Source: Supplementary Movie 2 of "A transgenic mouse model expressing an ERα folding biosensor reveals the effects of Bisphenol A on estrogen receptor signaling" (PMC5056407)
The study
The authors made FVB-background mice expressing, from a CAG promoter, the ligand-binding domain of estrogen receptor alpha (mutant G521T, reported earlier to lose estradiol binding but keep binding of other ligands) between two halves of firefly luciferase. Ligand-induced folding is designed to bring the halves together so that they emit light with D-luciferin. They use the mice to compare receptor ligands.

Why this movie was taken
It is one of the dynamic imaging runs. An anaesthetised mouse received a continuous tail-vein infusion of D-luciferin, then 1 µg of a ligand under the skin, in an IVIS Spectrum camera. Ligands tested were estradiol, raloxifene, diethylstilbestrol and 4-hydroxytamoxifen; which one is shown here is not stated. Single view: grey photograph of the mouse with light emission overlaid in colour (bar: blue low, red middle, green high; p/sec/cm²/sr). Images were acquired every 5 s for 30 min; the real time per movie frame and the spatial scale are not given.

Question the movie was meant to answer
Does light emission change over time after the ligand is given, and if so when, where and how strongly?

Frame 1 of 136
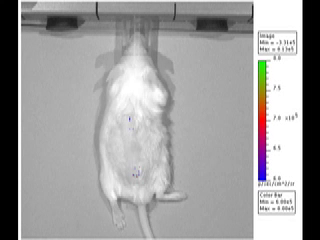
The system is a mouse whose cells carry, under the broadly active CAG promoter, a folding sensor: the ligand-binding domain of estrogen receptor alpha (G521T) set between two halves of firefly luciferase. In the intact receptor, a bound ligand repositions helix 12 and reshapes the domain. Here that folding should bring the luciferase halves together, so the enzyme can oxidise D-luciferin using ATP and oxygen and emit light. Because the sensor protein is already made, a response needs no new transcription; it should be limited mainly by how fast the ligand leaves the skin depot, enters the blood and reaches cells. The continuous luciferin infusion is meant to keep substrate from being the limit, though it may still be building up and could raise light by itself.

At this moment the sensor appears largely unfolded, or at least dim. The anaesthetised animal, apparently belly up, shows only scattered specks over the upper abdomen and a small cluster over the lower abdomen, most near the 6 × 10⁵ display floor. Tissue that looks dark may still emit below that floor. The specks could be ligand-independent reassembly, early ligand action or detector noise; their grouping hints at real weak emission, but one frame cannot decide. Whether ligand has been given yet is not shown.

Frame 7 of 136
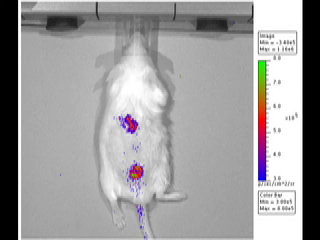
The sensor's light output has begun to rise, although most of the newly visible emission appears only because the display floor fell from 6 × 10⁵ to 3 × 10⁵ and exposed weaker tissue. The printed maximum climbs from about 8.1 × 10⁵ to 1.16 × 10⁶, roughly 40%, mostly in the last step, and more of the lower source passes the old floor. Ligand-induced folding or luciferin reaching enzyme already assembled could each give a gain of this size.

What is new is the anatomy of the low-level light. Two compact foci surround the earlier specks, one in the upper abdomen and a stronger one low on the midline, with faint emission continuing toward and along the tail. That settles my earlier doubt: the grouped specks were peaks of real emission, not noise.

Since CAG is broadly active, this patchiness probably reflects substrate supply, tissue depth and sensor amount together. Liver could supply the upper focus, because luciferin is reported to concentrate in liver and kidney (PMC4161938), and bladder or reproductive tract the lower one, but a surface image cannot identify them. The tail is the luciferin infusion route, so locally high substrate may light partly reassembled enzyme there without ligand.

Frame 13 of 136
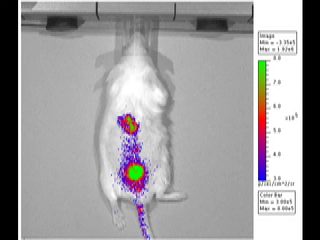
The sensor's light output is now clearly rising in every lit tissue: the display limits stay at 3 to 8 × 10⁵, yet peak radiance climbs steadily from about 1.2 to 1.8 × 10⁶. The low midline focus gains most, filling in from a ring around a dimmer centre until its core passes the display ceiling, while the upper abdominal focus brightens more modestly. Weak emission fills the midline between them, and the lit area of the tail more than doubles, running along one edge as a lateral tail vein would.

No bright front travels between the two foci; sites that were already lit brighten together, which fits something delivered by the circulation. Ligand folding more of the pre-made sensor could do this within minutes, but so could luciferin still accumulating and feeding enzyme already assembled. The tail's gain, in the vessel bed that receives the infusion, fits rising substrate without needing ligand. Luciferin is known to be excreted in urine, so if the lower focus is bladder, substrate collecting there could help explain its lead. Its widening halo probably combines tissue scattering with weaker emission from neighbouring tissue crossing the display floor, rather than spread of the sensor itself.

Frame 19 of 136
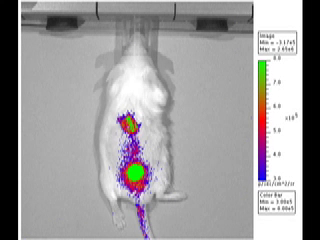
The lower midline tissue keeps increasing its light output while the rest of the animal gains more slowly. Peak radiance, which must lie in this focus because only its core is broadly above the display ceiling, climbs from 1.82 to 2.65 × 10⁶, about 45%, and the core widens. The upper abdominal focus also brightens, its stronger area growing by about a third, but far below the lower peak. The midline bridge gains a little, and the tail rises only slightly after its earlier climb.

This divergence weakens my earlier reading that the lit sites were brightening together through a shared circulating cause. A body-wide rise in luciferin or ligand should lift them more evenly, unless tissues differ in uptake or sensor amount. The nearly steady tail suggests that substrate supply near the infusion site is close to stable. A local process now looks more likely: perhaps excreted luciferin collecting in bladder urine and feeding sensor in its wall, or stronger ligand-induced folding in a nearby reproductive organ. The light alone cannot separate these.

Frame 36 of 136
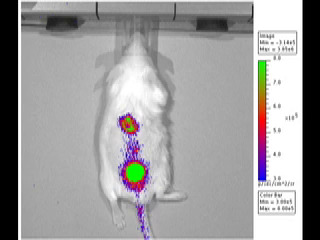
The animal's light output is splitting in two: the compact low-midline source keeps gaining but slows toward a plateau, while most other lit tissue dims. Peak radiance rises quickly from 2.65 to about 3.4 × 10⁶, then creeps to roughly 3.6 × 10⁶ as the core widens slightly. After a brief early maximum, the tissue around the core fades, the midline bridge thins, the tail becomes patchier and the upper abdominal focus loses some of its brightest area.

A halo made mainly by scattering should grow with its core, so much of it was probably separate tissue now emitting less. The fading tail also weakens my claim of stable substrate supply. Falling circulating luciferin could dim these tissues while excreted substrate keeps collecting in a bladder, the simplest guess for the lower source. Organ-specific ligand folding, with activity declining elsewhere, remains possible. Neither pattern supports a uniform, body-wide ligand response over this interval.

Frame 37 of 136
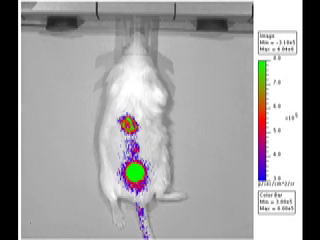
The animal's light-emitting tissues are essentially unchanged over this single step, so there is no sign of a new burst of ligand-induced folding. The low-midline core keeps its width, and the upper abdominal focus only rearranges its brightest pixels, as do the midline bridge and tail, all within frame-to-frame flicker. A small patch of emission between the two foci persists in place, so it is probably a real weak source.

The printed maximum rises from 3.65 × 10⁶ to just above 4 × 10⁶. A gain of about 10% would widen the area above the display ceiling only slightly, so its unchanged width does not argue against it, but one reading from the single brightest pixel cannot separate slow brightening in the lower tissue from noise. The near-plateau there, whether from bladder substrate or local folding, still stands.

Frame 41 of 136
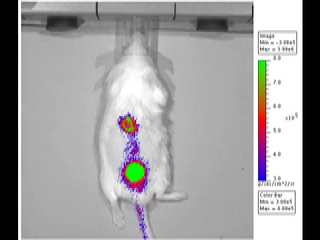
The lower midline tissue is holding a high light output and has probably kept rising slowly, while the other emitting tissues show no sustained change. The maxima that follow stay close to 3.9 to 4.0 × 10⁶, so the previous reading near 4 × 10⁶ was probably real signal. A gain of about 10% over 3.6 × 10⁶ would widen the core above the display ceiling only slightly, so its nearly constant width does not argue against it.

The upper abdominal focus, midline bridge and tail base only flicker, so their earlier dimming has paused rather than clearly reversed. Such a slow, local gain would fit luciferin still collecting in bladder urine, or sensor folding in a nearby organ approaching a balance between ligand delivery and loss. Nothing here marks a new body-wide ligand response.

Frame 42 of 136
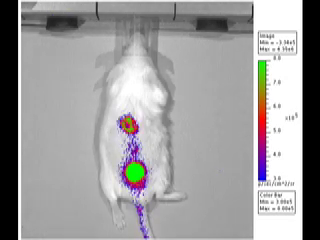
The emitting tissues show no clear change over this single step, so nothing here marks a new wave of ligand-induced folding. The lower midline core keeps essentially the same width. The printed maximum rises from 3.99 to 4.35 × 10⁶. A gain of that size might barely widen the core, but one reading cannot separate slow continued brightening from fluctuation. The midline bridge thins a little while the weak light between the lower focus and tail base becomes slightly more extensive; such opposite small shifts are expected when emission near the display floor flickers.

The upper abdominal focus keeps a dimmer centre partly enclosed by brighter emission in both frames. That repeat hints at real anatomy, perhaps neighbouring emitting areas or overlying tissue that absorbs light, though photon noise could still produce it. Bladder substrate and local sensor folding both remain possible for the lower source.

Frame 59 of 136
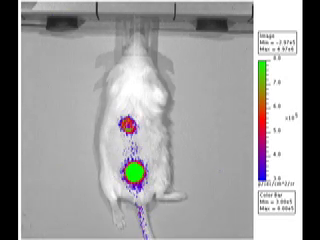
The animal's tissues are diverging again: the lower midline source still gains slowly while nearly all other lit tissue loses output, so the earlier pause in dimming has ended. The printed maximum rises unevenly but without levelling off, from about 4.35 × 10⁶ through values near 4.5 to 4.7 × 10⁶ to readings between 4.9 and 5.5 × 10⁶ late in the interval, and the core widens by at most a few per cent. Meanwhile the upper abdominal focus shrinks and loses most of its brightest area, the midline bridge thins and the tail grows sparser.

Tissue between the core and tail base fades most clearly with the bridge, leaving a tighter, more even rim that is probably mainly light scattered from the core. The fading area was therefore probably a separate source.

Declining circulating luciferin, reduced perfusion under anaesthesia or loss of folded sensor could each dim the wider body. A bladder retaining excreted substrate would escape the first, so I still favour it as a guess, but organ-specific ligand folding is not excluded. A body-wide ligand response remains absent.

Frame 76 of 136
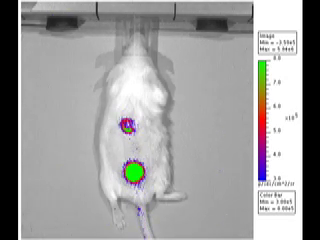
The mouse's upper abdominal source now separates into regions behaving differently: a small patch on its tailward edge strengthens and stays bright, while the rest fades around a dim centre. Because this pattern persists, it is probably real anatomy rather than photon noise, and I was wrong to treat the focus as one declining source. The patch could be tissue that retains luciferin, perhaps gallbladder or gut if some leaves in bile, or tissue with more ligand-folded sensor; neither is identified here.

The lower midline source reaches a plateau. Its maximum goes from about 5 to 5.7 × 10⁶ early and then fluctuates between about 5.5 and 5.9 × 10⁶, while its core keeps its width or narrows slightly. A peak that rises without a wider core means the light is becoming more concentrated as surrounding emission falls away. Meanwhile the midline bridge disappears, the tail loses most of its light and the outer halo contracts, so the wider body is still losing output. Falling circulating substrate with local retention explains this simply, but organ-specific ligand folding remains possible.

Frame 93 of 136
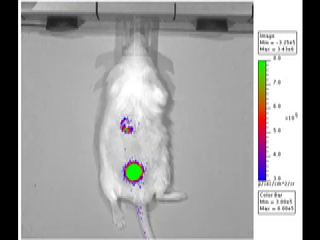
The lower midline source has passed its peak and is now losing output along with the rest of the animal. The printed maximum falls steadily from nearly 6 to about 3.4 × 10⁶, roughly 40%. The core above the display ceiling narrows by about 15%, close to what a source of fixed shape should show when it simply dims by that amount.

This weakens my idea that this source simply retains luciferin. Sudden bladder emptying fits poorly with such a gradual loss, and no light spreads onto nearby fur. If it is bladder, later urine carrying less luciferin could dilute what is there. Elsewhere, ligand leaving the sensor could let it unfold. Enzyme inactivation or less oxygen and ATP under anaesthesia are other possibilities.

The upper abdominal tissue also fades: its tailward patch, which I had described as staying bright, shrinks to a few strong pixels. The midline bridge stays absent, and the tail is down to sparse emission near the display floor. Broadly shared dimming suggests falling substrate or ligand supply, but light alone cannot say which.

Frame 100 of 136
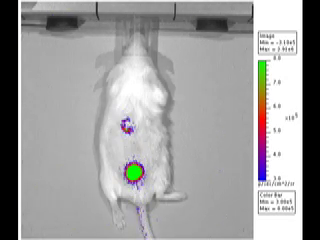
The lower midline source is still losing output, but more slowly, while the other lit tissues nearly hold steady. Its printed maximum falls from 3.43 to about 2.91 × 10⁶, about 15%, with much of the drop early. The core above the display ceiling narrows by a few per cent, about what a source of fixed shape should show for this much dimming.

The light profile therefore gives no sign of spreading or flattening, so it neither supports nor excludes a bladder whose luciferin is being diluted. Less substrate reaching the same tissue, uniform loss of folded sensor, or slow enzyme inactivation would all look alike here.

The upper abdominal tissue keeps its dim centre, and its tailward patch weakens only slightly, within flicker. The few specks on the tail and toward the tail base show no trend, so nothing suggests a renewed ligand response.

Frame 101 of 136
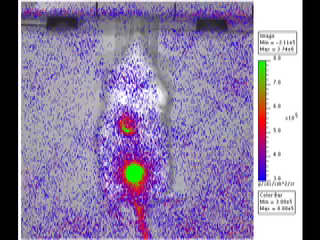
The animal's sensor has probably not switched on across the body. The sudden emission over head and flanks also covers the bare stage, which holds no luciferase, so most of it is likely stray light or afterglow. It is sparse beside the body and on the dark fittings, as expected of light reflecting from pale surfaces.

An added background could also lift already weak tissue above the display floor, explaining much of the stronger tail, midline and upper abdominal focus, whose dim centre and brighter tailward edge persist. The lower midline core looks wider, because its rim is lifted past the ceiling, yet the printed maximum falls from about 2.91 to 2.74 × 10⁶. A wider core with a lower peak is what added background gives, so the source itself shows no surge and has probably dimmed further. The tail and the tissue next to it stand out above their surroundings, so a real rise there cannot be excluded.

Opening the chamber to inject ligand could cause this, though no injection is seen. If so, the earlier rise and fall that I partly credited to ligand folding would be a baseline governed by luciferin supply and excretion.

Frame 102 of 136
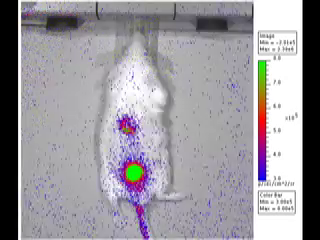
The tissues show no broad ligand-driven surge. The whole-field glow has mostly collapsed in one step, on the bare stage as well as over the head and flanks, which supports stray light or decaying afterglow rather than sensor folding. With that background reduced, the upper abdominal tissue again shows a dim centre and weaker tailward edge, and the midline loses much of its apparent gain.

The tail is the exception. It dims, but stays lit along its whole visible length, as does the tissue between the tail base and the lower source, although both were almost dark just before the flash. The nearby hind foot and stage have nearly cleared, so background alone does not easily explain this. More luciferin entering through the tail vein is the simplest guess.

The lower midline core returns close to its earlier width. Its maximum falls from 2.74 to about 2.3 to 2.4 × 10⁶, a loss that could be largely the removed background. The body outline and hind limbs lie exactly where they did before the flash, so no handling or injection is visible. If ligand was given at the flash, any response should be judged from here, once the residual glow fades.

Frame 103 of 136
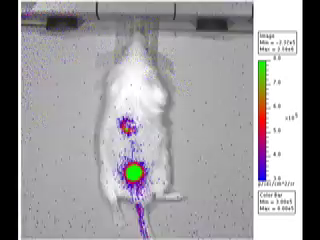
The sensor shows no clear body-wide switch-on yet; the animal's own emission is re-emerging as the residual glow clears. Specks over the flanks and the bare stage beside the hindquarters have largely gone, and those that remain gather mostly near the head end, on the stage as well. Because stage and fur cleared together, this loss was background, not unfolding sensor.

The midline bridge thins to a few streaks, and emission along the tail and between the tail base and the lower source weakens, so part of their strength was borrowed from that glow. What remains in both places is still far above the level just before the flash, while the hind foot and nearby stage show none, so part of the tail's gain is probably real. The upper abdominal tissue keeps its dim centre and brighter tailward edge, confirming that both belong to the animal.

The lower midline source may have stopped falling. Its blurred maximum goes from about 2.4 to perhaps 2.6 × 10⁶ although background was removed, but its core does not widen. One such reading could be photon noise or the first effect of ligand or fresh luciferin; only a sustained rise would distinguish a response.

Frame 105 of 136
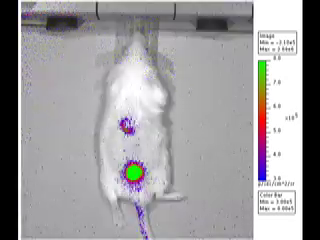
The lower midline source has probably stopped declining for now, while no body-wide ligand response has emerged. Its blurred maximum stays near 2.6 × 10⁶ as the residual glow clears, which makes a single noisy reading less likely. The core does not widen, however, so any gain is small. Local sensor folding or fresh luciferin reaching a bladder could each produce it.

Weaker tissues still lose output: the midline bridge is reduced to a few specks, the halo contracts, especially toward the tail base, and the upper abdominal source shrinks, but keeps its dim centre and brighter tailward edge. The tail also dims, yet it holds a continuous line of emission along one edge that was nearly gone just before the flash, and the tissue toward the tail base likewise stays above its earlier level. The hind foot and stage are now dark, so this is probably the tail's own light. Fresh luciferin in the infused tail vein would explain it without ligand, since the upper abdomen has fallen back almost to its earlier output.

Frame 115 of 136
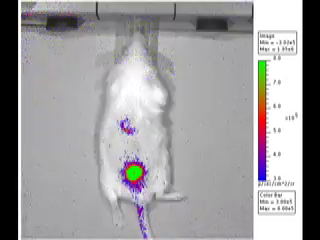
The mouse's light output is shifting tailward rather than rising across the body. The lower midline source resumes its decline, its blurred maximum falling from about 2.6 to just under 2 × 10⁶, so the slight gain I suggested last time was only a brief fluctuation. Its core narrows little for that much dimming, which fits a flattening profile, as if luciferin in a bladder were being diluted or light were coming from a broader area of tissue.

Meanwhile tissue between this source and the tail base brightens progressively until it joins the tail's emission, while the tail holds a steady output along its infused edge. The stage and hind foot stay dark, so residual glow is not the cause and this gain is probably real. Renewed luciferin flow through the tail vein is the simplest guess; ligand-induced folding in perineal or genital tissue is also possible.

The upper abdominal source holds near its output just before the flash, shrinking at most slightly toward its tailward edge, and the midline bridge stays almost absent, so a body-wide ligand response is still not evident.

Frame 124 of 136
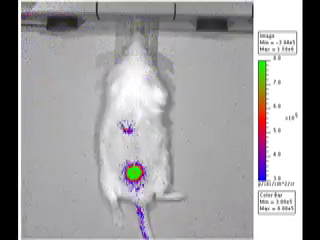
The mouse's abdominal sources are falling, without the sustained rise expected if ligand were folding more sensor there, while the tail keeps its light. The lower midline source loses perhaps a fifth of its blurred maximum, from just under 2 to about 1.5 to 1.6 × 10⁶, in a gradual, flickering decline, and by the end its core is about 14% narrower. That narrowing is what a fixed source should do as it dims, so it weakens my case for luciferin spreading out in a filling bladder.

Tissue toward the tail base also fades and loses most of its link with the tail, so the perineal gain was short-lived. The tail does not follow: it stays lit along its whole visible edge, far above its level just before the flash. The upper abdominal source shrinks toward its brighter tailward edge.

Steady tail emission with fading abdominal sources suggests that luciferin still enters the tail vein, so a simple halt of the infusion is unlikely. Enzyme inactivation, slower circulation, excretion or sensor unfolding could dim the abdomen. If ligand was given at the flash, neither abdominal source has gained since. One explanation is a ligand that the G521T domain binds poorly, as reported for estradiol, but the fade cannot identify it.

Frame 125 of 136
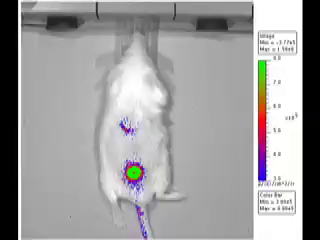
The mouse's sensor output is essentially unchanged over this single step, so there is no sign of new ligand-induced folding. The lower midline core keeps its width and its blurred maximum stays at about 1.5 to 1.6 × 10⁶. The upper abdominal source shows fewer strong pixels on its tailward edge and a clearer curved arm along one side, while the tail base gains a few brighter pixels. Those shifts are within flicker.

A darker point at the centre of the lower core, faintly present before, is now clear. The same place was dim while this source was first brightening, so it is probably a fixed feature: light-absorbing tissue or a local dip in emission, hidden whenever the core exceeded the display ceiling. It is too small to reveal a ring-shaped organ.

Specks over the head, stage and fittings vanish all at once as the whole picture refreshes, so they were video residue rather than lingering glow. The tail's line of emission survives that refresh, which confirms that its light since the flash comes from the animal.

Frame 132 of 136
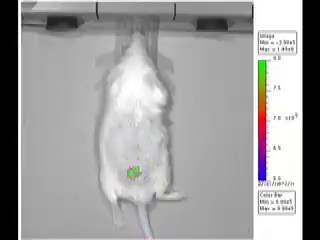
The mouse's tissues continue a slow decline, and the sudden near-disappearance of light at the end is not sensor unfolding. The display floor jumps from 3 to 6 × 10⁵, hiding the upper abdominal source and most of the tail, which were mostly below 6 × 10⁵ already. Before that step, the link toward the tail base had thinned, the upper source had dimmed, and the tail had weakened but was still lit. The lower source kept its outer width within about 6%, while its area above the display ceiling shrank by roughly 40% as the dim centre opened.

The floor cannot explain everything: the lower tissue above 6 × 10⁵ is now mottled and smaller than expected from the previous step. Yet the blurred maximum stays near 1.4 to 1.5 × 10⁶, against 1.5 to 1.7 × 10⁶ before. Luciferin washout or ligand loss should lower the peak too, and not so abruptly, so a processing change, video blending or time jump is more likely. No ligand-driven rise appears.

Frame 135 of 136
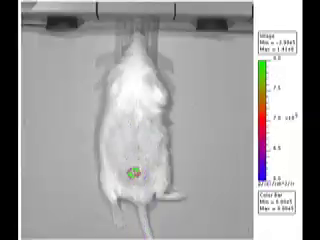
The mouse's lower midline source is holding low, nearly steady output, with no sign of late ligand-induced folding. Its blurred maximum flickers around 1.4 × 10⁶, and at most the area above the display ceiling shrinks slightly as bright pixels rearrange around a dim centre. This could reflect a slow balance between luciferin supply and loss, or between ligand binding and release; the light cannot separate them.

The smaller, mottled source persists after the floor change, so brief video blending, which I suggested, is unlikely to explain it; a processing change or time jump remains possible. The dim centre also recurs, making a single noisy pixel unlikely. Scattering should blur light from a deep organ, so such a sharp dip suggests a superficial absorber or processing rather than a bladder lumen. Faint streaks beside the source and along the tail barely flicker and are probably video residue, not emitting tissue.

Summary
The mouse makes a sensor in which the estrogen receptor ligand-binding domain joins two luciferase halves. Ligand-induced folding should bring the halves together to oxidise infused D-luciferin, so light reflects sensor folding, substrate supply and tissue depth together. Times are frame numbers, because the real interval is unknown. In frame 1 only specks pass the 6 × 10⁵ floor. At a lower floor, the lower midline, upper abdomen and tail emit (frame 7), then all brighten (frames 7–19). The lower source keeps gaining, its printed maximum reaching a plateau of about 5.5 to 5.9 × 10⁶ (frames 62–76), while most other tissue fades from about frame 23. The lower source then falls to 3.4 × 10⁶ (frame 93) and about 1.4 × 10⁶ (frame 135). The glow at frame 101 also covered bare stage, so most of it is not sensor activity. After it, the tail stays brighter than before (frames 102–131) while both abdominal sources decline overall. The final display-floor change hides weaker tissue.

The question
The movie answers partly. Light clearly changes: from about 1.2 × 10⁶ (frame 7) the maximum rises roughly fivefold, then falls about fourfold from its peak (frames 76–135). The strongest change is at the lower midline; the upper abdomen and tail peak earlier and lower (about frames 19–23). Whether ligand caused this is not shown, because injection time, ligand identity and a control are missing, and the mouse does not visibly move. If ligand came before or near the start, the early rise could include folding, though luciferin build-up would look similar. If it came near frame 101, only the tail gained lastingly and perineal tissue briefly (frames 102–131), which fits renewed luciferin supply at least as well as folding. The movie alone cannot choose.

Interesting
First, the lower midline source brightens while other tissue dims (frames 23–76). Excreted luciferin feeding sensor in bladder wall could explain this, as could folding in a reproductive organ. The divergence is clear; its cause is a guess. A small dim centre at the same place in frames 8–13 and 115–131 suggests fixed anatomy. Bladder catheterisation, excised-organ imaging and a mouse with constitutive full-length luciferase could separate substrate from folding.

Second, the upper abdominal source has a dim centre and a brighter, longer-lasting tailward edge (frames 76–131). Liver, gallbladder or gut may differ in luciferin handling, or overlying tissue may absorb light. Luciferin is reported to concentrate in liver and kidney (PMC4161938). The pattern is fairly certain, the organs are not. Excised-organ imaging and tomography registered to CT could identify them.

Third, emission along one edge of the tail nearly vanishes by frame 100, then returns and lasts from frame 102 to 131, while the nearby foot and stage go dark again. Tissue toward the tail base joins it briefly (frames 106–119). A resumed or faster infusion through a lateral tail vein, or better tail perfusion, could do this. The return is fairly certain, its cause is not. Co-infusing a fluorescent tracer, with vehicle-only controls, would test it.

